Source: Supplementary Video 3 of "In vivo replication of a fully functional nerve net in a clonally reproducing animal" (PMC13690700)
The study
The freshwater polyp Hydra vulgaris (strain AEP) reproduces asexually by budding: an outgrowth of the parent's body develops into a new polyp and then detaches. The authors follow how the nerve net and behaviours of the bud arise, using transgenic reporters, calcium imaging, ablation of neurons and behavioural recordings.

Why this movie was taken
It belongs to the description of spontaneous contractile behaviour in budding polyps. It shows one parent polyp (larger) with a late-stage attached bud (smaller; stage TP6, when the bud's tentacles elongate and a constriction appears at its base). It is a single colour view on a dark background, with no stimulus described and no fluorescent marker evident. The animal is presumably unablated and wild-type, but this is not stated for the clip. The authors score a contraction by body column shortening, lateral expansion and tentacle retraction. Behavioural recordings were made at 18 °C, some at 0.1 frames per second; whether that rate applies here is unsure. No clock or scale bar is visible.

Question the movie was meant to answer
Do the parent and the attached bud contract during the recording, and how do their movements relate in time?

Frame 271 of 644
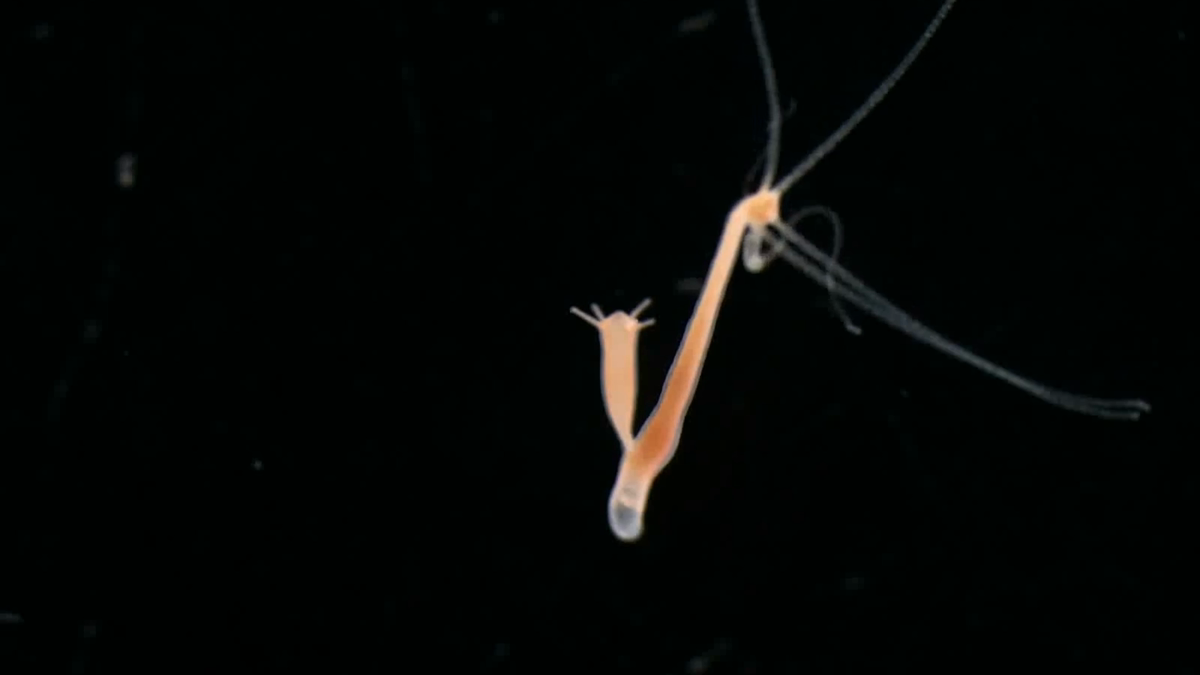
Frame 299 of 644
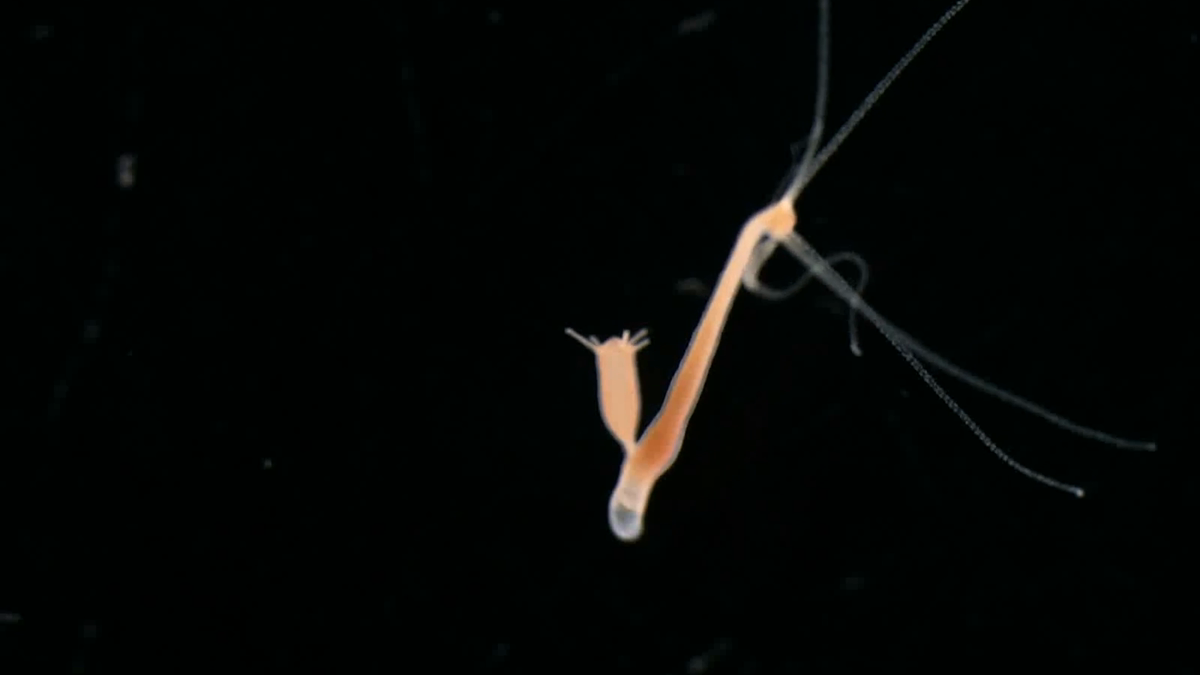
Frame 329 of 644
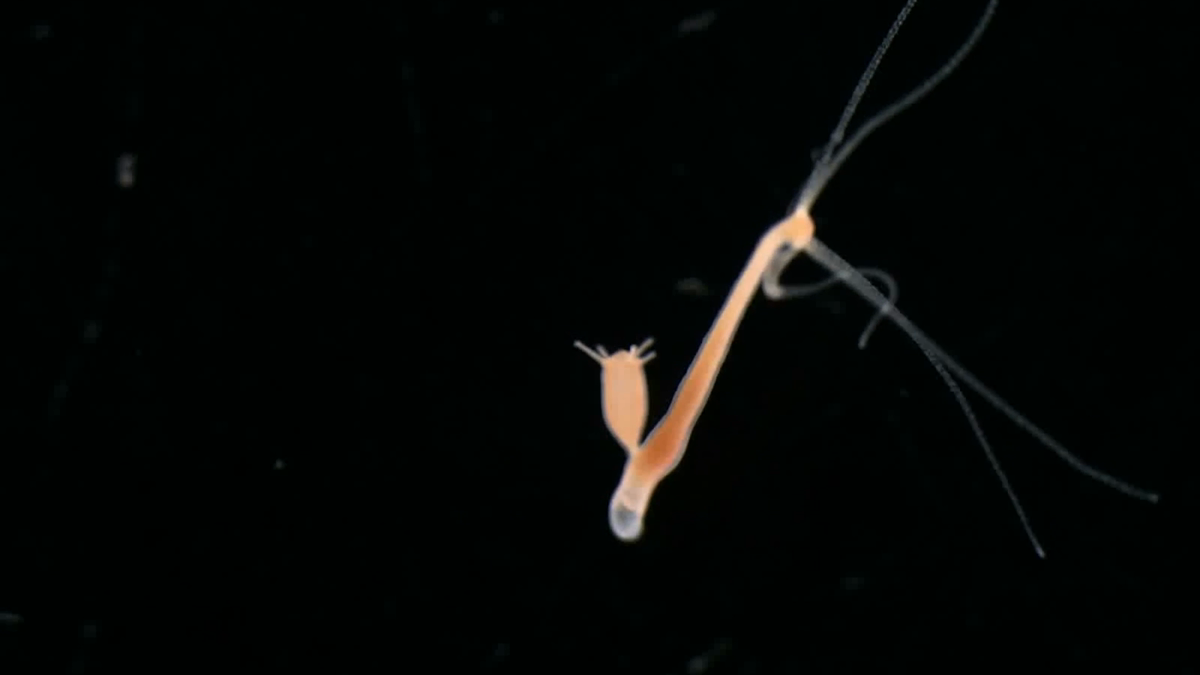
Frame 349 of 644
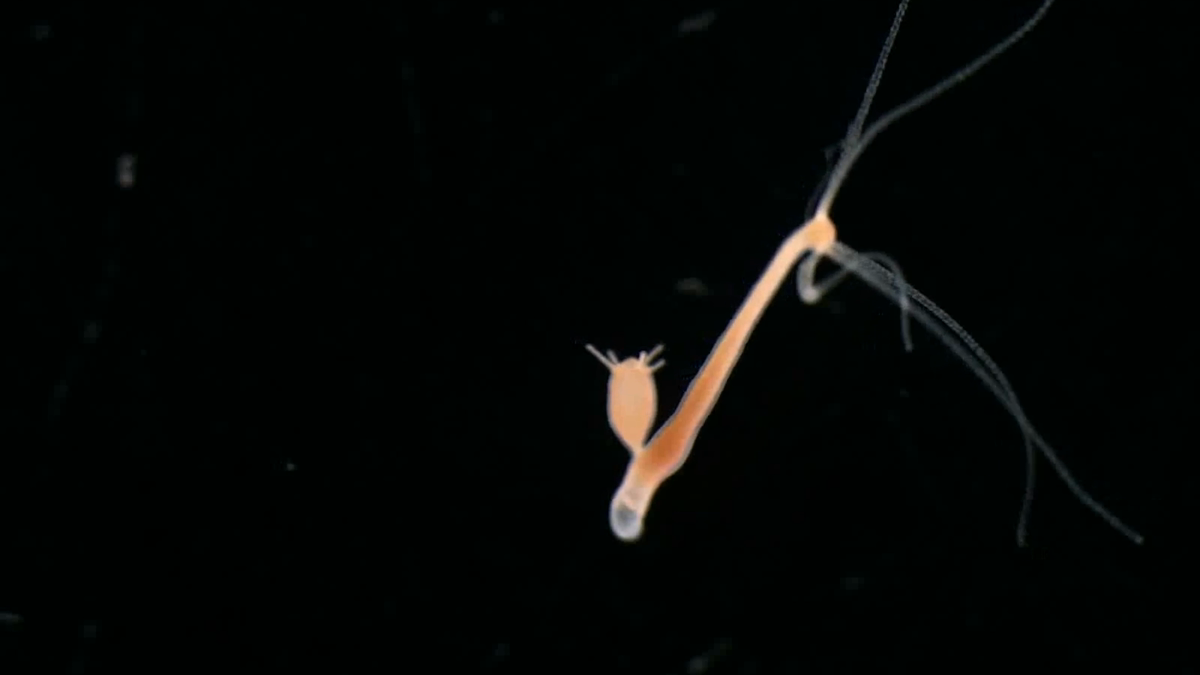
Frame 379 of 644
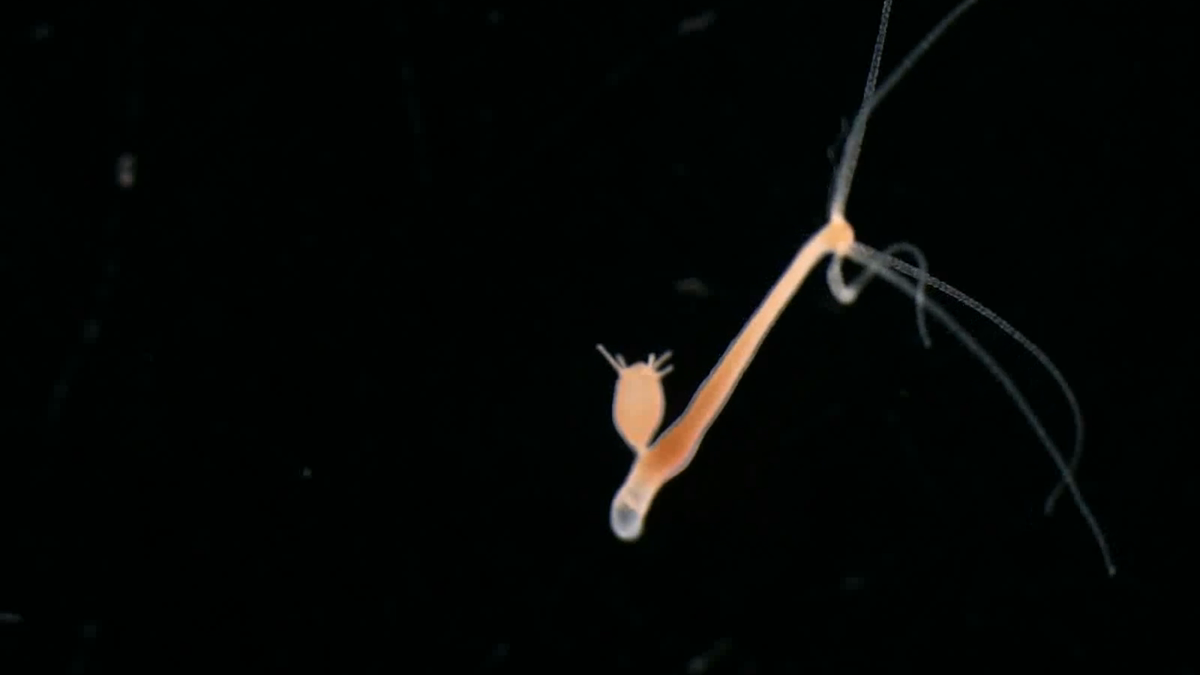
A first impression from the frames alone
The attached bud contracts on its own, in steps, while the parent holds length and then extends. Seen: the bud is long and slender at 276, visibly shorter and wider at 294, and ovoid by 349-386 (notes: about 14% lost between 281 and 289, about a third in total). Over the same frames the parent's length changes by about 1%, then increases as the bend below its head opens. The junction barely moves, so mechanical pull explains little. Established: in adult Hydra, contraction bursts shorten the whole column together, and gap-junction coupling is thought to help. Inference: excitation in the bud either does not cross the junction or does not recruit parental muscle, although the tissue is still continuous. This bears directly on the movie's question, but it is a single event in one animal.

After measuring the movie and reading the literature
An attached Hydra bud contracts without its parent
In the one event filmed, a nearly mature Hydra bud shortens by about a third while the parent it is still attached to neither shortens nor widens, which is what the source paper says this movie shows.

What cannot be tested comes first: this is one contraction in one bud-parent pair, and nothing in the movie reports excitation. Coincidence statistics and the site of any conduction block are out of reach.

The event itself is plain. I separated bud from parent at the neck in 322 frames. The bud is 126.0 px long just before onset, 106.8 px at frames 291-299 and 84.4 px at 379-391, a loss of 15% and then 33%. Its width rises by 35%. In the preceding 170 frames it never lost more than 1.7 px over 12 frames. Shortening with widening argues against a mere tilt.

The parent gains 1.1% in length across the fast step, stays between 354 and 361 px until frame 351, and then extends. Its column width is flat. A comparable measure finds a parental contraction when there is one: in Video 4 the parent's head-to-foot distance falls 68% and its column widens from 19 to 75 px.

The 'steps' amount to one fast phase, a pause of about 20 frames and a slower phase; finer stairs are near-duplicate frames.

Several measurements go against the simple reading. The junction drifts 9 px down and 14-15 px sideways by the end, though only 3-4 px in the fast step, when the bud loses 19 px. The visible bud tentacle hardly shortens, although tentacle retraction is one of the authors' criteria. The parent's projected length fell 8% just before the event, with little widening, as a bend formed below its head. Of two such dips one was followed by a bud contraction, so a delayed link is unlikely but not excluded. In Video 4 the bud rotates and overlaps the parent, so its lack of contraction could not be measured.

The paper already reports this finding. Its supplement captions this clip as an independent contraction of a TP6 bud, the Results place such contractions from TP6A onward, and Fig. S7A shows them in two animals. The Fig. 4 image was unavailable. The peer review and Reporting Summary searches added nothing.

The first reader's inference, that excitation does not cross the junction or does not recruit parental muscle, fits but is untested. The paper suggests the bud gains its own circuits, N1 late and perhaps N2 earlier, and leaves the handling of conflicting parental signals open. Innexin-2 peduncle neurons appear in late but not early buds. What remains unpublished is one time course without a clock.

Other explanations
(1) Passive pull or compression by the leaning parent: about 2%. For: the junction drifts 9 px down and 14-15 px sideways over the event. Against: in the fast step the bud loses 19 px while the junction moves 3-4 px, and the bud widens. (2) Foreshortening by tilt: about 1%; for: single view; against: maximum width rises 35% and the outline becomes ovoid. (3) Delayed response to the parent's apparent shortening at 203-250: about 3%. For: it ends some 30 frames before onset. Against: little widening, a bend forming below the head; of 2 such dips (about 65-107 and 203-250), only the second was followed by a bud contraction, so 1 of 2, too few to settle it. (4) Segmentation, duplicate frames or drift: under 1%; foot fixed at y=540 to frame 387. The mechanism (uncoupled pacemakers or block at the neck) is not ranked.

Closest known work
Nearest: PMC13690700, the source paper (opened): the same event in the same movie, classed as an independent contraction; what is left as new is only a pixel time course of one event. Next: PMC3882753 (opened, passages): contraction bursts are rapid series of contractions; innexin-2 peduncle neurons, implicated in them, are present in late but not early buds; no bud-parent timing in the passages read. Abstract openings only: PMC8324302, PMC7452734, PMC8144215 (Hydra contraction circuits), PMC11014954, PMC3180645 (bud-parent boundary and Notch).

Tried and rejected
Hidden parental contraction: not found by length, area or width. Parental dip as trigger: 1 of 2 dips followed by a bud event, not supported but not excluded. Bud volume by row widths abandoned, since tentacles and in some frames the parent entered the mask. Bud length before about frame 100 not used, because the bud was partly overlapped and the neck cut moved. Bud length in Video 4 not measurable. Real-time rates not given, as the frame interval is unknown.

